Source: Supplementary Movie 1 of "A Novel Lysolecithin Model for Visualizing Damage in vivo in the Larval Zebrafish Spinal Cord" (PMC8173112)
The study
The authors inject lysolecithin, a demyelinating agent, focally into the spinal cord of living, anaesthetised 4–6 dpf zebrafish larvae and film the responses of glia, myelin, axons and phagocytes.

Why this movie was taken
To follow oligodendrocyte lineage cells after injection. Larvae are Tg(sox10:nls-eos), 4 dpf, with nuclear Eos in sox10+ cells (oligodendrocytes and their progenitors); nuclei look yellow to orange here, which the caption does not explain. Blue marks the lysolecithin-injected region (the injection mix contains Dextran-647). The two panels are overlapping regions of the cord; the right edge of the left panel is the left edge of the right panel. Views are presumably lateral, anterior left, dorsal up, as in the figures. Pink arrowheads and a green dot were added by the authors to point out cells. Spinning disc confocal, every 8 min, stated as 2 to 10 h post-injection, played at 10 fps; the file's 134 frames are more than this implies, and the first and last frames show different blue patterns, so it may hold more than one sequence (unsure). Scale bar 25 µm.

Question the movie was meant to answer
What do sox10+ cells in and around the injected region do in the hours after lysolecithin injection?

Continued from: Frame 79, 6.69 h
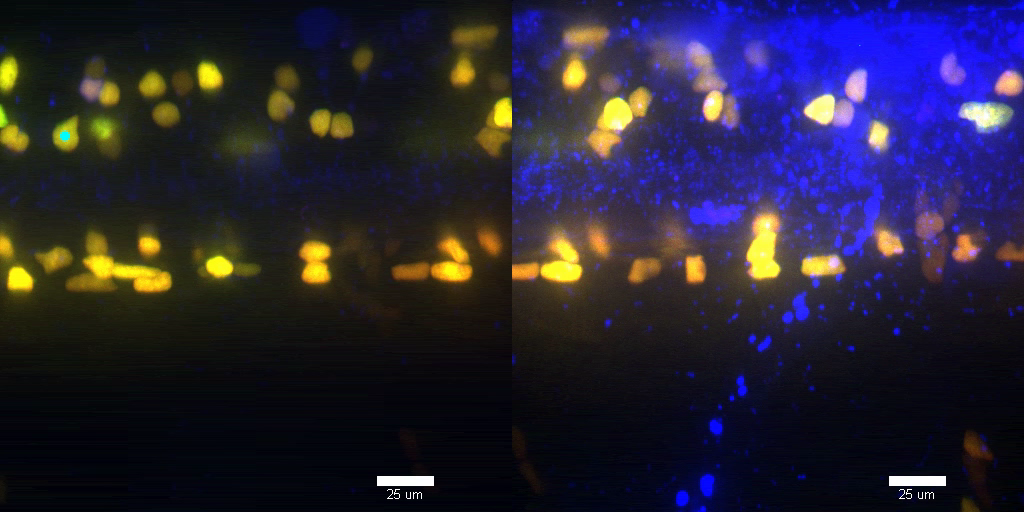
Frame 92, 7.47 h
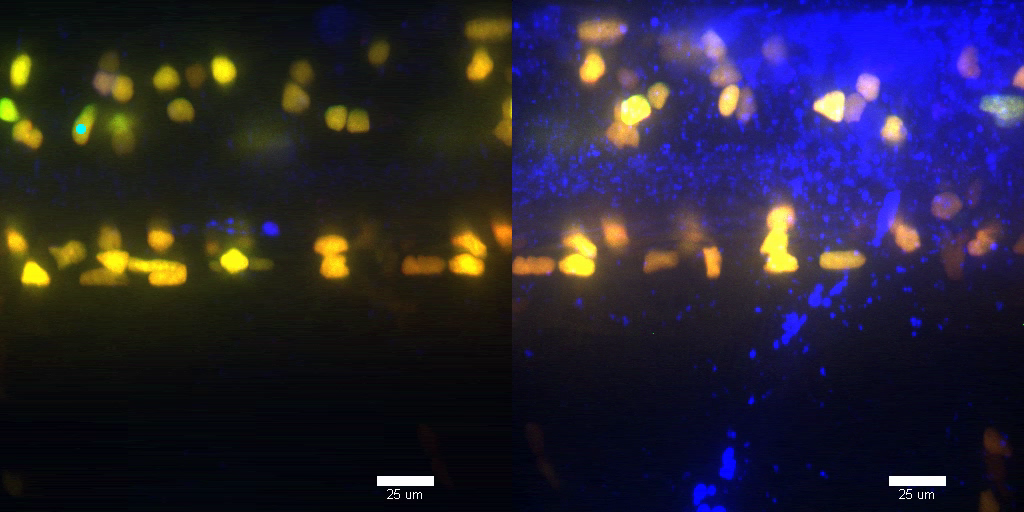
The dextran-laden cell makes a second outing from the lesion. It first finishes its return, lingers beside the lesion for about five steps, then travels out again along the dorsal side of the ventral row, about 190 µm in seven steps, ending as a compact deposit with beads ahead of it. The nearly unbroken series of positions makes one cell likely and strengthens my phagocyte reading, with several vesicles carried together. The deposit at the motor nerve exit stays put as a slender rod, so it is a separate structure.

The marked dorsal sox10+ nucleus elongates abruptly at the end, yet shifts only a few microns beyond drift; this may be the start of migration. Other sox10+ cells hold position. Near the haze, the ragged, dextran-overlapped dorsal nucleus blurs and partly sharpens again without breaking up, so depth explains its paler spells, and some ventral nuclei dim as Eos fades across this view.

Dextran along the presumed motor nerve keeps rearranging over a persistent distal deposit.

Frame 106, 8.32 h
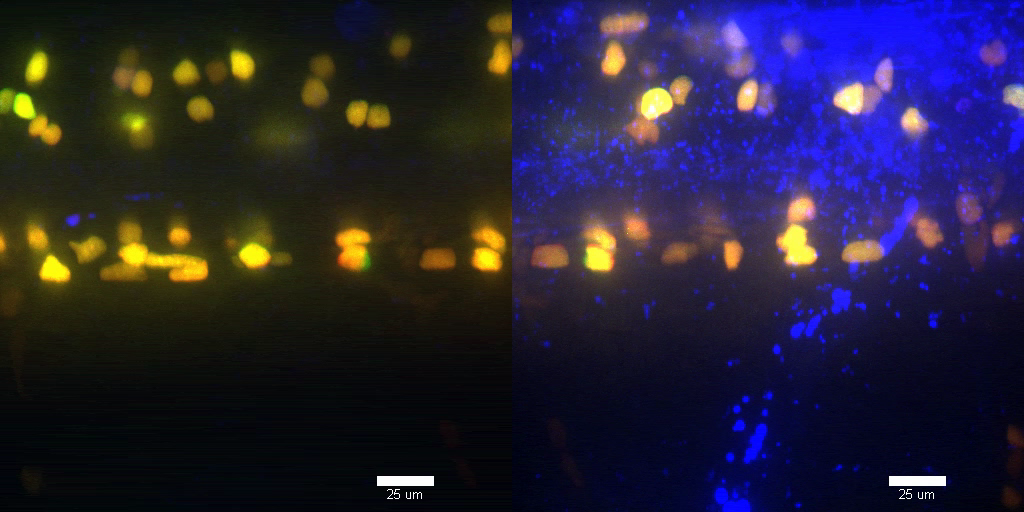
A second marked sox10+ cell is now clearly migrating, confirming what was only a possibility in earlier notes. The marked dorsal nucleus moves about 15 µm beyond drift, mostly dorsally and mainly in the first half of the interval. It first broadens, then becomes a teardrop with a blunt dorsal front and a trailing ventral tail, as if squeezed through tissue. The tail draws in, leaving a small round profile that fades beside a dorsal cluster without fragments. It probably turned deeper, like the progenitor that vanished and re-emerged, but its fate is open. Its mainly dorsal path shows no clear homing to the lesion.

The dextran-laden cell moves another 100 µm or so from the lesion along the ventral row, to the edge of the view, and is lost. Later a similar body reappears at that edge and moves back about 25 µm, suggesting reversal and patrol, although another cell could explain it.

Other sox10+ nuclei largely hold position. Dextran along the presumed motor nerve keeps shuffling between clumps and beads.

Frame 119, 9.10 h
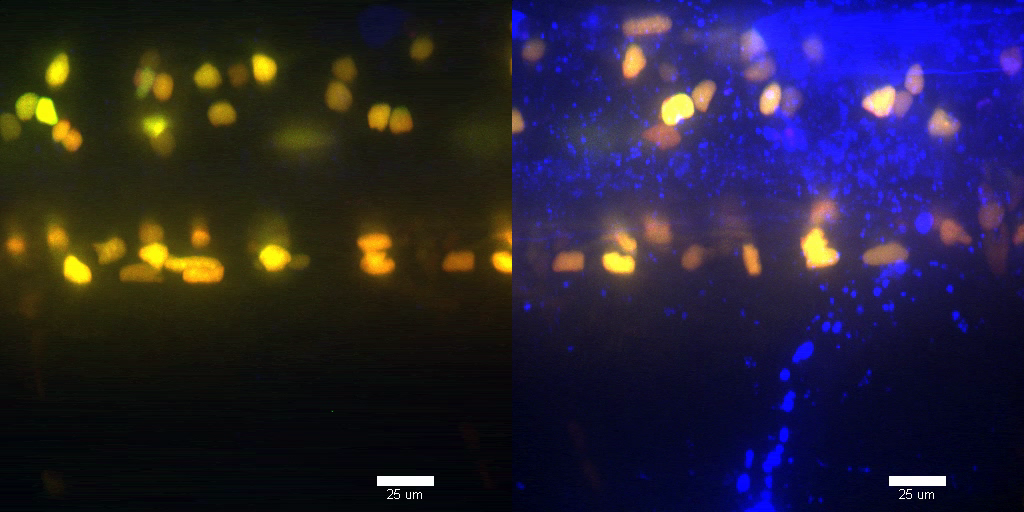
A dextran-laden cell now most likely travels back toward the lesion along the dorsal side of the ventral row. Successive sightings cover roughly 240 µm beyond drift, with the last visible step the shortest, before it is lost near the bright nuclear stack. Near the lesion it appears as a broad, shape-changing body up to about 20 µm long. This supports reversal and patrol by a phagocyte and weakens the axonal-cargo alternative.

Meanwhile, a second body appears across the lesion, reaches the rod at the motor nerve exit, and retreats out of view, so at least two motile dextran carriers are probably active. The rod shortens and ends compact and rounded, one of the shapes it has taken before.

The marked migrating sox10+ cell probably survives. After a few steps with nothing visible, an elongated nucleus with the same Eos balance emerges between the nuclei of the dorsal cluster where it faded, making four nuclei where there were three, and then keeps its place. It seems to have wedged itself among them. Other sox10+ nuclei largely hold position and stay intact. Dextran along the presumed motor nerve again spreads from clumps into beads.

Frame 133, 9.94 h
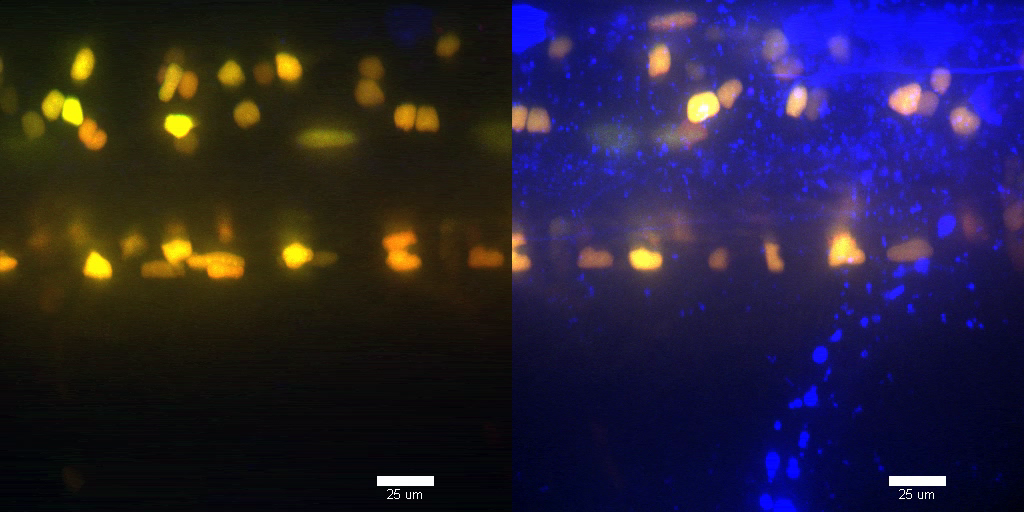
The sox10+ population stays in place and largely intact, with no new migration or division apparent. The ragged Eos-bright dorsal nucleus first becomes compact and smooth, then fills out into a broad, angular nucleus within two or three steps, keeping station beside its dim neighbour. The nucleus probably came better into plane or reoriented; other dorsal cells sharpen and several ventral ones blur soon afterwards, so recovery from injury is not shown. In the cluster dorsal to it, the elongated nucleus that emerged where the marked migrating cell faded keeps its place and sharpens in the same step, so that cell, if it is the same one, has settled among its neighbours with an intact nucleus.

Near the lesion, a dextran-rich patch overlaps a pale dorsal nucleus, then lies beside it while that nucleus remains whole. This could be a phagocyte making contact, or a dye-filled cell entering the plane; engulfment is not evident. The compact former rod holds position, and no carrier is seen patrolling the ventral row. Dextran along the presumed motor nerve again rearranges between clumps and beads.

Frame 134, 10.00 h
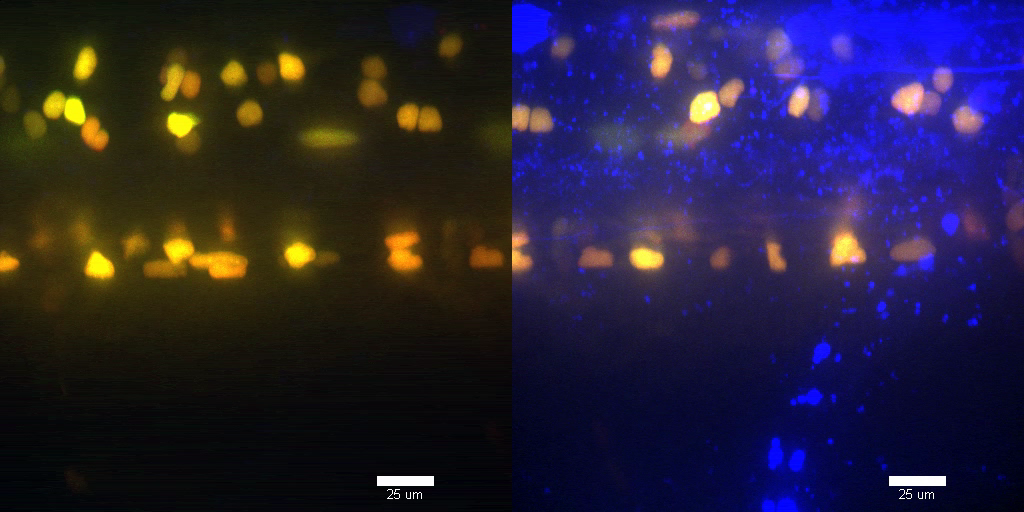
The sox10+ cells end the movie in place and intact: apart from a small drift shared by the whole cord, no nucleus moves, divides or fragments. The broad, angular dorsal nucleus keeps its shape, and the pale nucleus near the dextran patch stays whole.

Only the dextran along the presumed motor nerve changes clearly. Within one step, the elongated bead just below the ventral row and several small beads between the larger deposits disappear, leaving three main clumps separated by gaps, while the distal pair stays within a few microns of its place. Small, fast carriers probably move between, or merge with, slower deposits, though whether axons or phagocytes hold them is still unresolved. The former rod remains compact.

Over these hours, then, most sox10+ cells persist near the lysolecithin; one probably divided, three migrated without homing to the lesion, and death was never proven. Nuclear Eos cannot show whether their myelin sheaths survived.

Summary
In the 4 dpf spinal cord, sox10+ progenitors divide and migrate, and some become oligodendrocytes that wrap axons; nuclear Eos reports their positions and nuclear shape, not their sheaths. Lysolecithin disrupts lipid membranes.

A dorsal progenitor probably divided early (2.00–2.72 h): its chromatin split into two sets that re-formed smooth nuclei. A cell from near the ventral row crossed the cord in bursts (2.2–3.7 h), apparently slipped past those daughters, then paused against another nucleus. An unmarked cell moved about 18 µm dorsally (2.9–3.2 h). A third migrated mainly dorsally (7.5–8.3 h), faded, and probably re-emerged wedged in a dorsal cluster (8.6–10.0 h). Most other nuclei only drifted with the cord.

Two nuclei near the dextran haze became lobed or mottled from about 2.7 h, but stayed whole and later looked rounder and smoother. One long dextran-filled axon vanished in a single step near 2.3 h, leaving puncta while its neighbours stayed sharp. The broader fading of dextran in one panel was much weaker in the same tissue seen in the other panel, so it is largely an imaging effect. Motile dextran-laden bodies, probably phagocytes, ran along the ventral row from 5.8 to 9.0 h.

If frames really are 8 min apart, 134 of them span more than 8 h, and the field jumps and refocuses near 2.15 h, so times and speeds are provisional.

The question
The movie answers partly. Most sox10+ cells that stayed in view, including many within dextran-rich tissue, kept intact nuclei and stable neighbours (2.00, 4.71, 10.00 h). One probably divided (2.00–2.72 h), and three migrated within the cord (2.2–3.7, 2.9–3.2 and 7.5–8.3 h); none showed steady homing to the lesion.

Death remains unproven. Lobed or mottled nuclei near the haze (3.02, 4.35 h) kept their size or recovered their outline, so they are weak evidence of damage; Eos dimmed across the whole view and several nuclei left and re-entered the focal plane. The better candidates are a small round body that faded from 2.0 to about 4 h and a long nucleus, smooth at first, that was ragged and grainy by 6.69 h. Drift of roughly 100 µm carried cells on the far side of the injection out of view, so survival there is unknown. There is no uninjected control here, and myelin is not visible, so neither an injury-specific response nor demyelination can be judged.

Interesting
The first migrating progenitor moved in steps of roughly 15 to 25 µm separated by long pauses, its nucleus stretching before or during moves, and passed other sox10+ cells; a later migrant probably settled among others. This could mean that the nucleus is pulled through crowded tissue and that contact does not always repel progenitors. I am confident of the stepping, less so of the passing. Membrane and nuclear labels, filmed faster in injected and sham larvae, would test both.

One dextran-laden body apparently ran about 190 µm out along the dorsal side of the ventral row and back, then out again for nearly 300 µm (6.1–7.7 h), and a similar body returned later (8.2–9.0 h). Phagocytes in this study's mpeg1-reporter larvae use the same ventral tract in comparable steps, so tracts may serve as routes that carry debris away from the lesion. I am fairly sure of the tracks and moderately sure of the cell type; mpeg1 or mfap4 reporters, with macrophage/microglia depletion, would test it.

Dextran along a presumed motor nerve repeatedly clumped and beaded between slower deposits, including one fixed where the nerve leaves the cord. It could be axonal cargo, or phagocytes following the nerve. I am sure of the rearrangement, not the carrier; mnx1 and phagocyte reporters, plus dextran without lysolecithin, would separate these.

